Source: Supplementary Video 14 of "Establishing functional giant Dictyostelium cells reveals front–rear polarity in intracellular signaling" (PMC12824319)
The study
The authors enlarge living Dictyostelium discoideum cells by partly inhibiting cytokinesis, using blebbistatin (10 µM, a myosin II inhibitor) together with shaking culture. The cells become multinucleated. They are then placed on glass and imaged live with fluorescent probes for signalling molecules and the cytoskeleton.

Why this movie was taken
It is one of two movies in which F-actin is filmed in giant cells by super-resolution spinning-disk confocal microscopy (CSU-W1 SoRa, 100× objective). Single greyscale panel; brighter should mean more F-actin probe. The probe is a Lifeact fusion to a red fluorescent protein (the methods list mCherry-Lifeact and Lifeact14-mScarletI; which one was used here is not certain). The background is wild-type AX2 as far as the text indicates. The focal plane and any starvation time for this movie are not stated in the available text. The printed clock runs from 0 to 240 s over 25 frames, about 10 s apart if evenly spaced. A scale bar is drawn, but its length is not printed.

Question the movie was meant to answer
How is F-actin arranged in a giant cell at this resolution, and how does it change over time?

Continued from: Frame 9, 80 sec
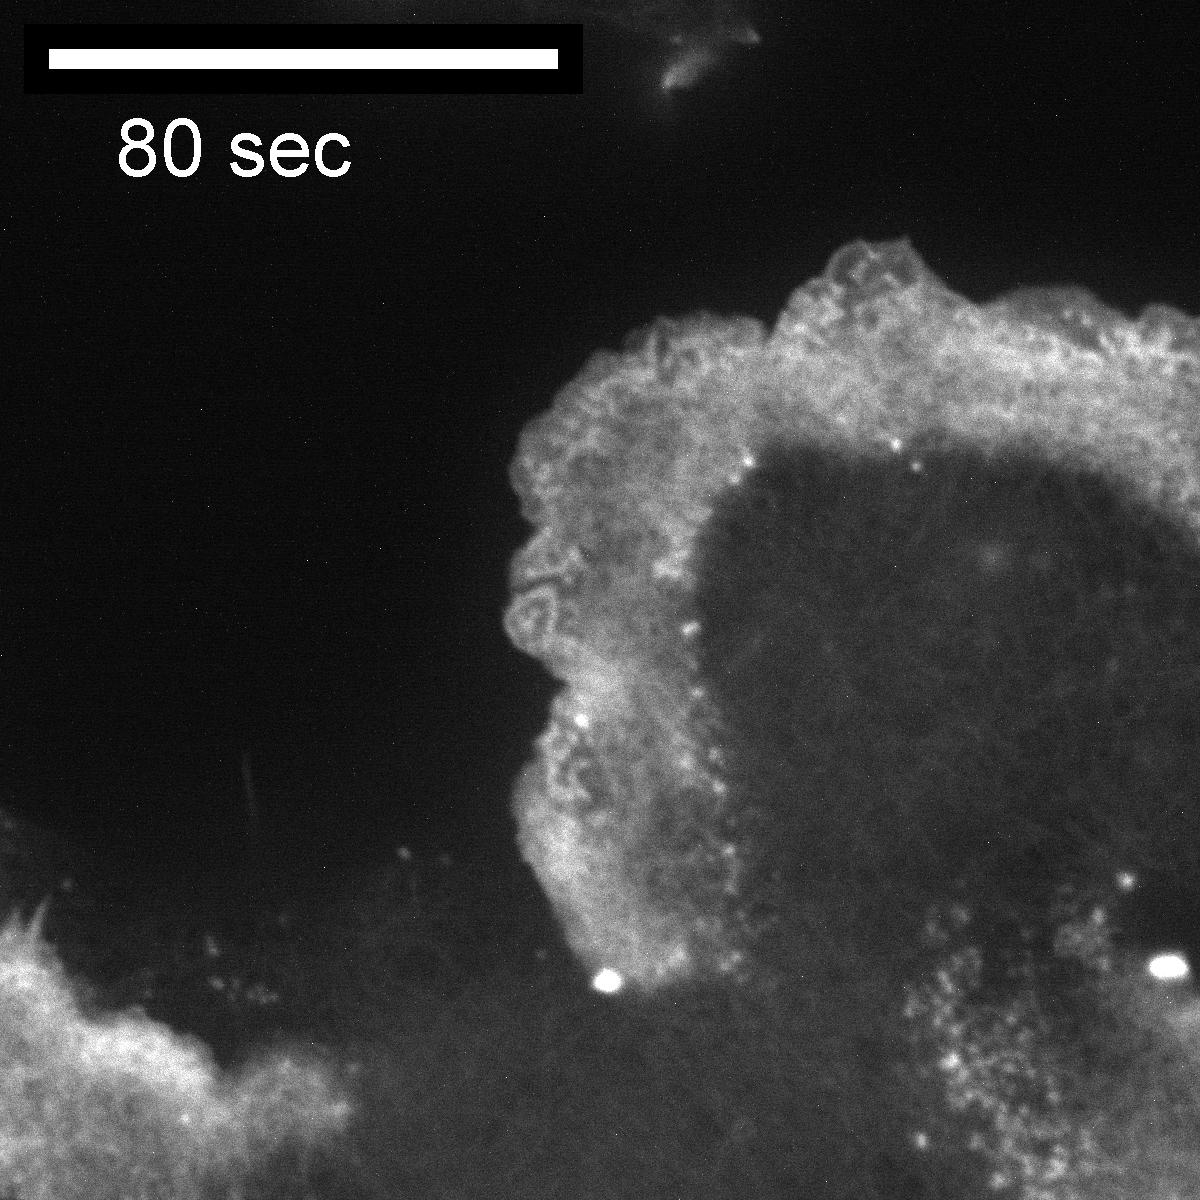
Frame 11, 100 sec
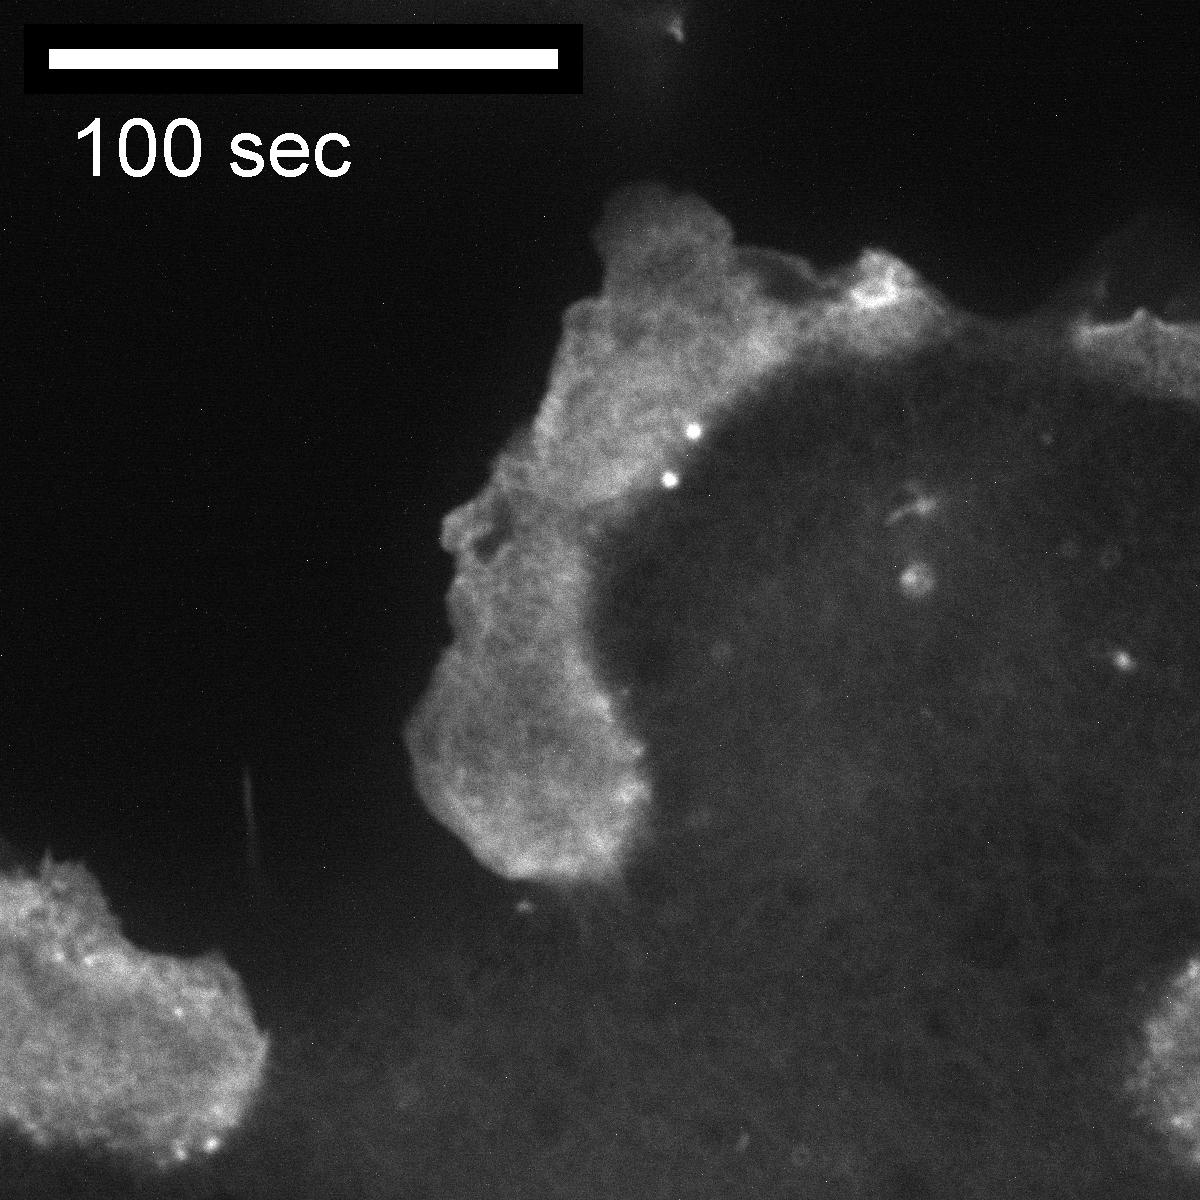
The travelling actin band now breaks into separate protrusive segments, so its fronts compete or fail independently instead of staying one coordinated arc. At 90 s the band is still continuous and its margin smoother, with folded ruffles around a dark hollow on top. By 100 s the network has vanished from one stretch to the right of that hollow, leaving thin, concave, retracting membrane between a small F-actin-rich ridge and the band's right-hand remnant. The hollow itself persists as a dim strip of membrane between the ridge and the advancing lamella, with no closure visible, so it did not mark the place where the band failed; it may be a ruffle or an open cup.

Where nucleation persists, protrusion continues: the upper-left segment sends out a broad, dim lamella, and the left segment advances as a rounded lobe. Between them the band narrows, as its back gains on its front. Its lower end rounds up and leaves the concave corner, and the bright body there is gone. The lower-left domain also gains a back boundary.

The puncta are nearly gone, except two spots at the back. In the cleared cortex, a small ring and a branched streak appear, perhaps actin-coated endosomes or new nucleation sites.

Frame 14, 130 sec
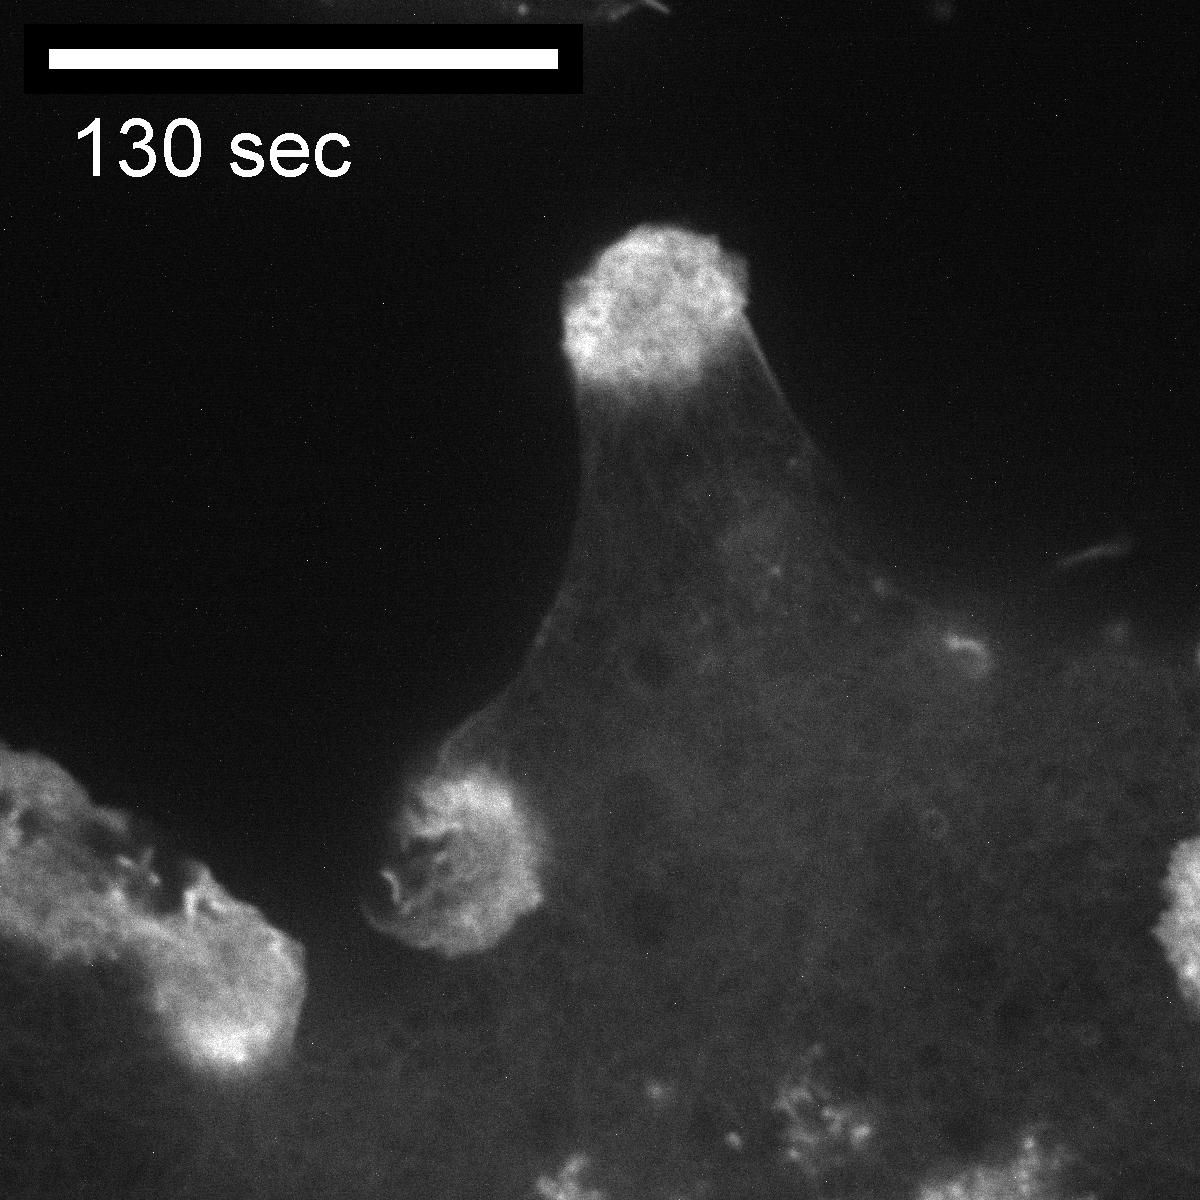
The travelling band has now split into two isolated F-actin patches, and the quiet margin between them is being drawn inward. By 110 s its narrow waist has lost its actin, leaving thin concave cortex. The right-hand remnant also fades and that flank retracts far into the cell, with a brief bright bundle at 120 s. Cortical or membrane tension probably pulls these edges in, while the patches may resist by holding the substrate.

The upper patch's lamella peaks around 110 s, then withdraws to a spike and disappears. The patch condenses into a dense cap on an actin-poor stalk, so it stays actin-rich without advancing. The left patch pushes out a small dim tip by 120 s, then retracts and hollows from its outer side into a crescent of ridges, from local disassembly or folding.

Deep in the cell, a chain of puncta near the earlier ring vanishes by 120 s, probably an aborted ignition. Other clusters near the lower interior expand into lacy islands by 130 s, resembling the earlier wave birth.

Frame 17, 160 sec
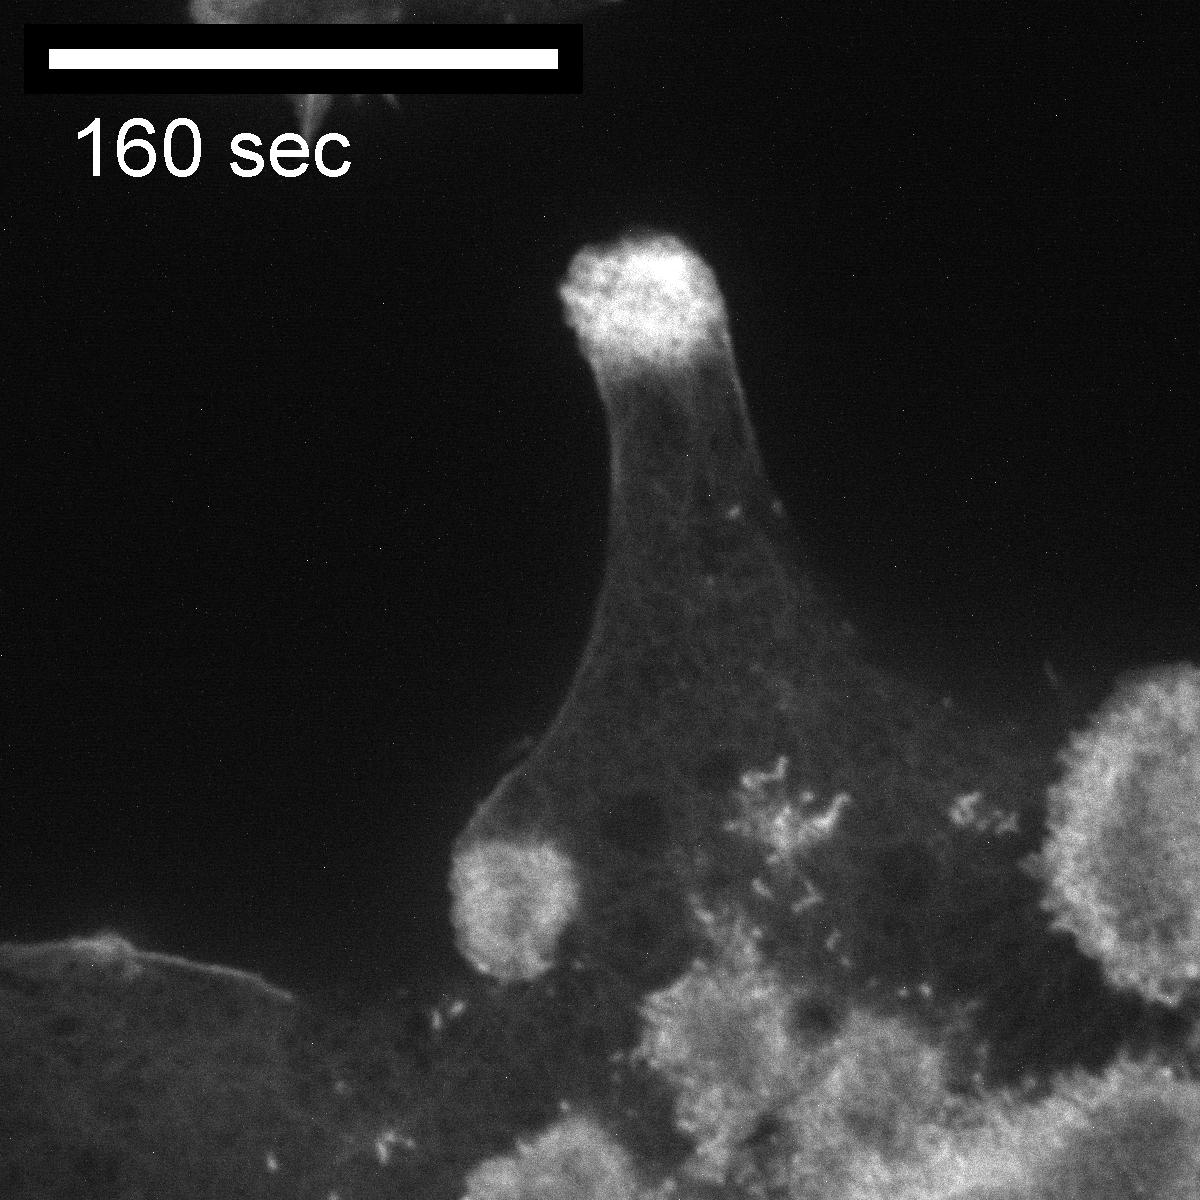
A second generation of basal actin waves is now igniting in the interior while most of the old marginal fronts fade. The lower lacy islands grow through 140 s and partly fuse by 150 s; by 160 s they form broad territories with frayed rims, confirming them as wave births. The domain at the right spreads steadily as a dense, spiky rim around a dimmer centre. Ahead of both, scattered puncta at 150 s become worm-like clusters within 10 s, so cortex that cleared around 70–80 s has probably recovered its excitability.

The lower-left front collapses fastest, leaving a dim patch at 140 s and then thin, smooth cortex. The left patch loses its folded outer crescent by 150 s and shrinks to a compact disc as the edge draws inward, favouring disassembly over cup closure; by 160 s the disc has widened again by about 40%, so it survived and has probably turned from retraction to expansion. The upper cap brightens and shrinks while its stalk narrows, so it probably still holds the substrate against tension. Competition for shared actin or regulators might link the losses to interior growth, but recovery from refractoriness could explain the ignition alone.

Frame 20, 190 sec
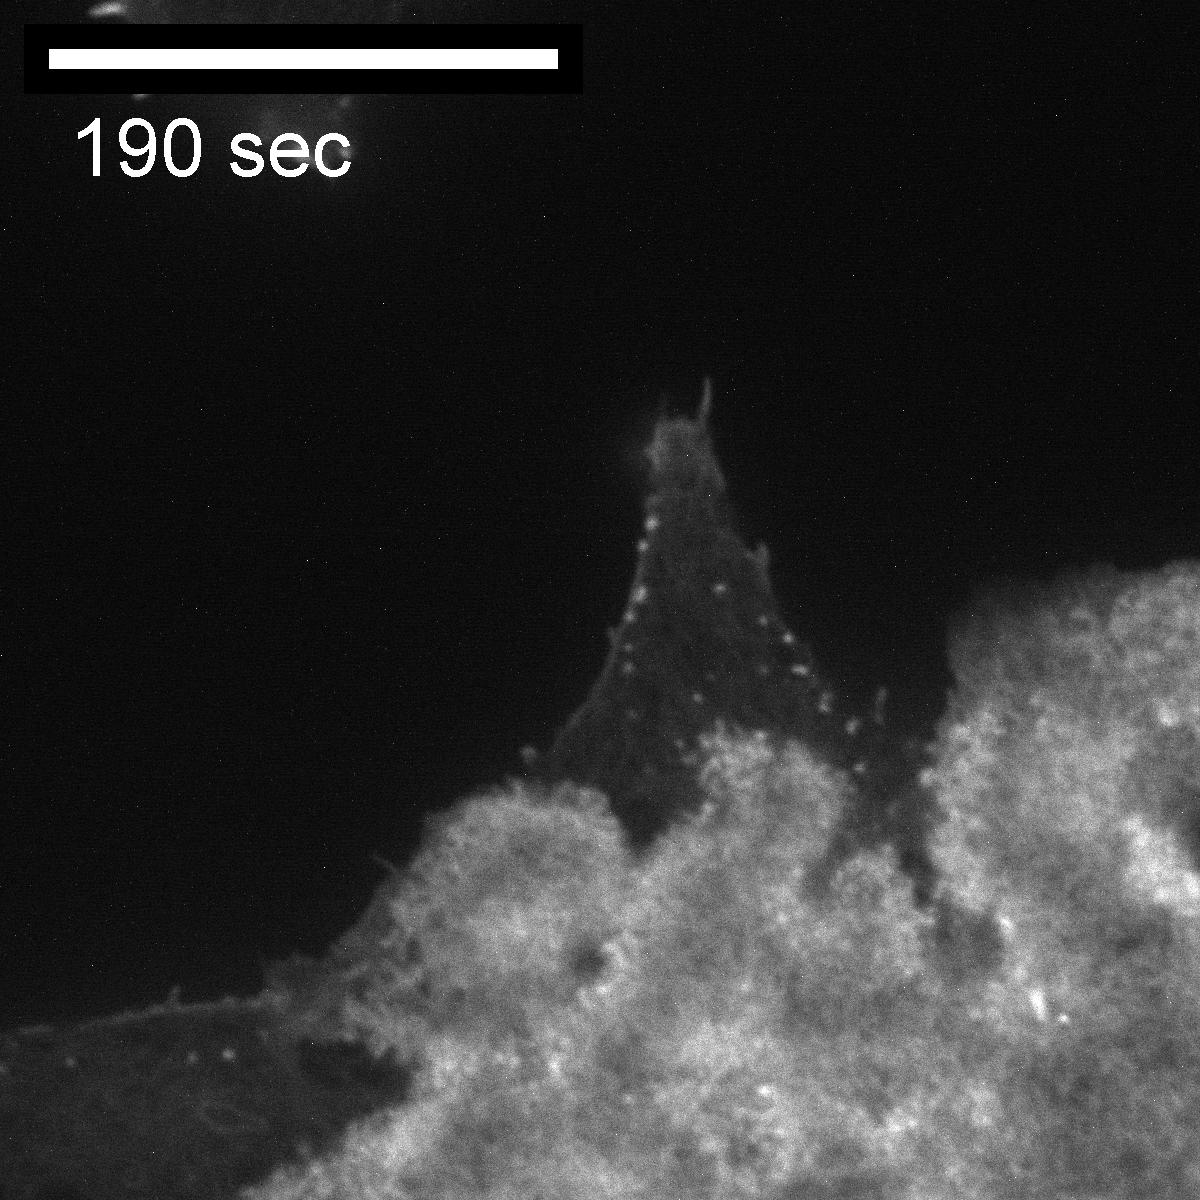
The second-generation waves have now merged into one sheet across most of the visible basal cortex. At 170 s the territories swell and bridge; by 190 s only small actin-poor gaps remain where fronts met. As in the first round, contact removes the rims but not the active membrane behind them. Ignition is not all-or-none: the worm-like cluster ahead dims to a haze at 170 s, then the advancing front covers its site, while its right-hand neighbour simply disappears.

The left disc keeps expanding, grows a ragged rim and joins the sheet, so a shrunken first-round patch has re-entered the second round as a wave instead of needing a fresh ignition. Wild-type waves in other cells also alternate between retraction and expansion (PMC3199247). The right-hand domain pushes outward behind a thin, dim lamella.

The upper cap contracts to a bright core at 170 s and is almost gone by 180 s, when a fold lifts beside the tip. The stalk then shortens several times faster than before, supporting the idea that the cap anchored it. Puncta along its retracting edges may be endocytic actin on slackening membrane, or adhesion remnants.

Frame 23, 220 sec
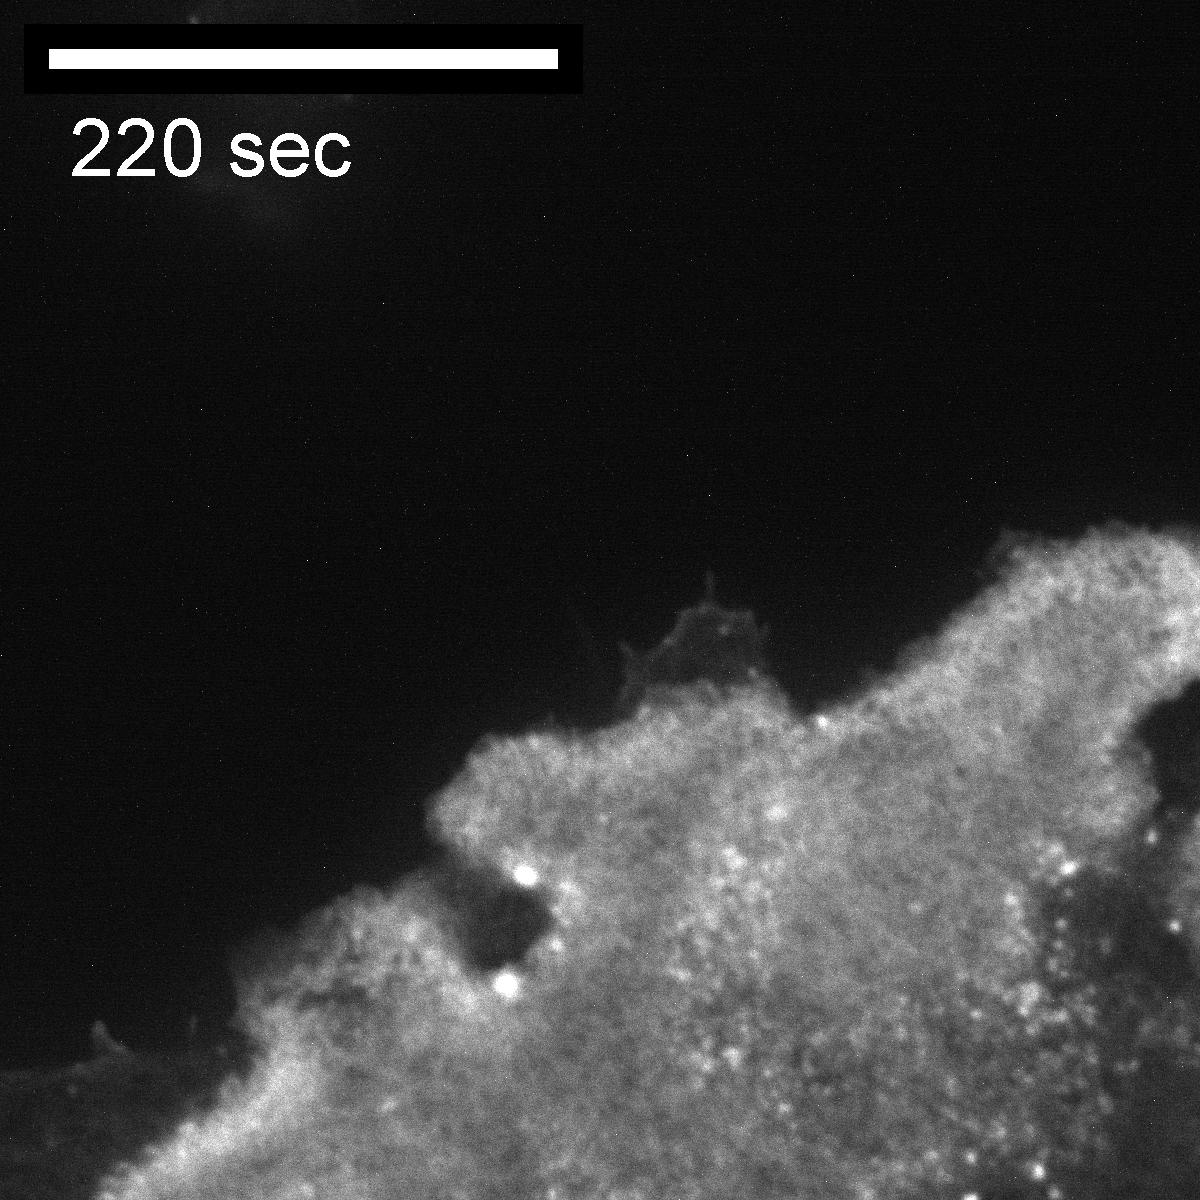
The merged second-generation wave is now turning from a sheet into a travelling band again, because it keeps advancing at its front while the membrane behind starts switching off. The last seams fill by 200 s, leaving a short-lived bright focus where the right-hand domain joined. By 210 s the lower interior breaks into F-actin puncta, and by 220 s its right side has opened into dark cortex dotted with more of them, again renewed from frame to frame rather than persisting. Fusion, puncta and clearing recur in the same order as in the first round, supporting a repeatable excitable cycle.

The front invades quiet cortex on the lower left and fills the cleft beside the right-hand lobe. It also overruns the base of the unanchored stalk, whose tip retracts ever more slowly.

Actin is also lost in sharply bounded holes. One opens inside the right-hand lobe by 200 s and borders the cleared cortex by 220 s. Another opens inside the left disc by 210 s, beside the last closed gap in membrane that was dense 10 s earlier, then breaks through to the margin. Both are flanked by intense bodies. They are probably local loss of the network or detachment of the membrane, with actin condensing at the rim, although opening cups could look similar.

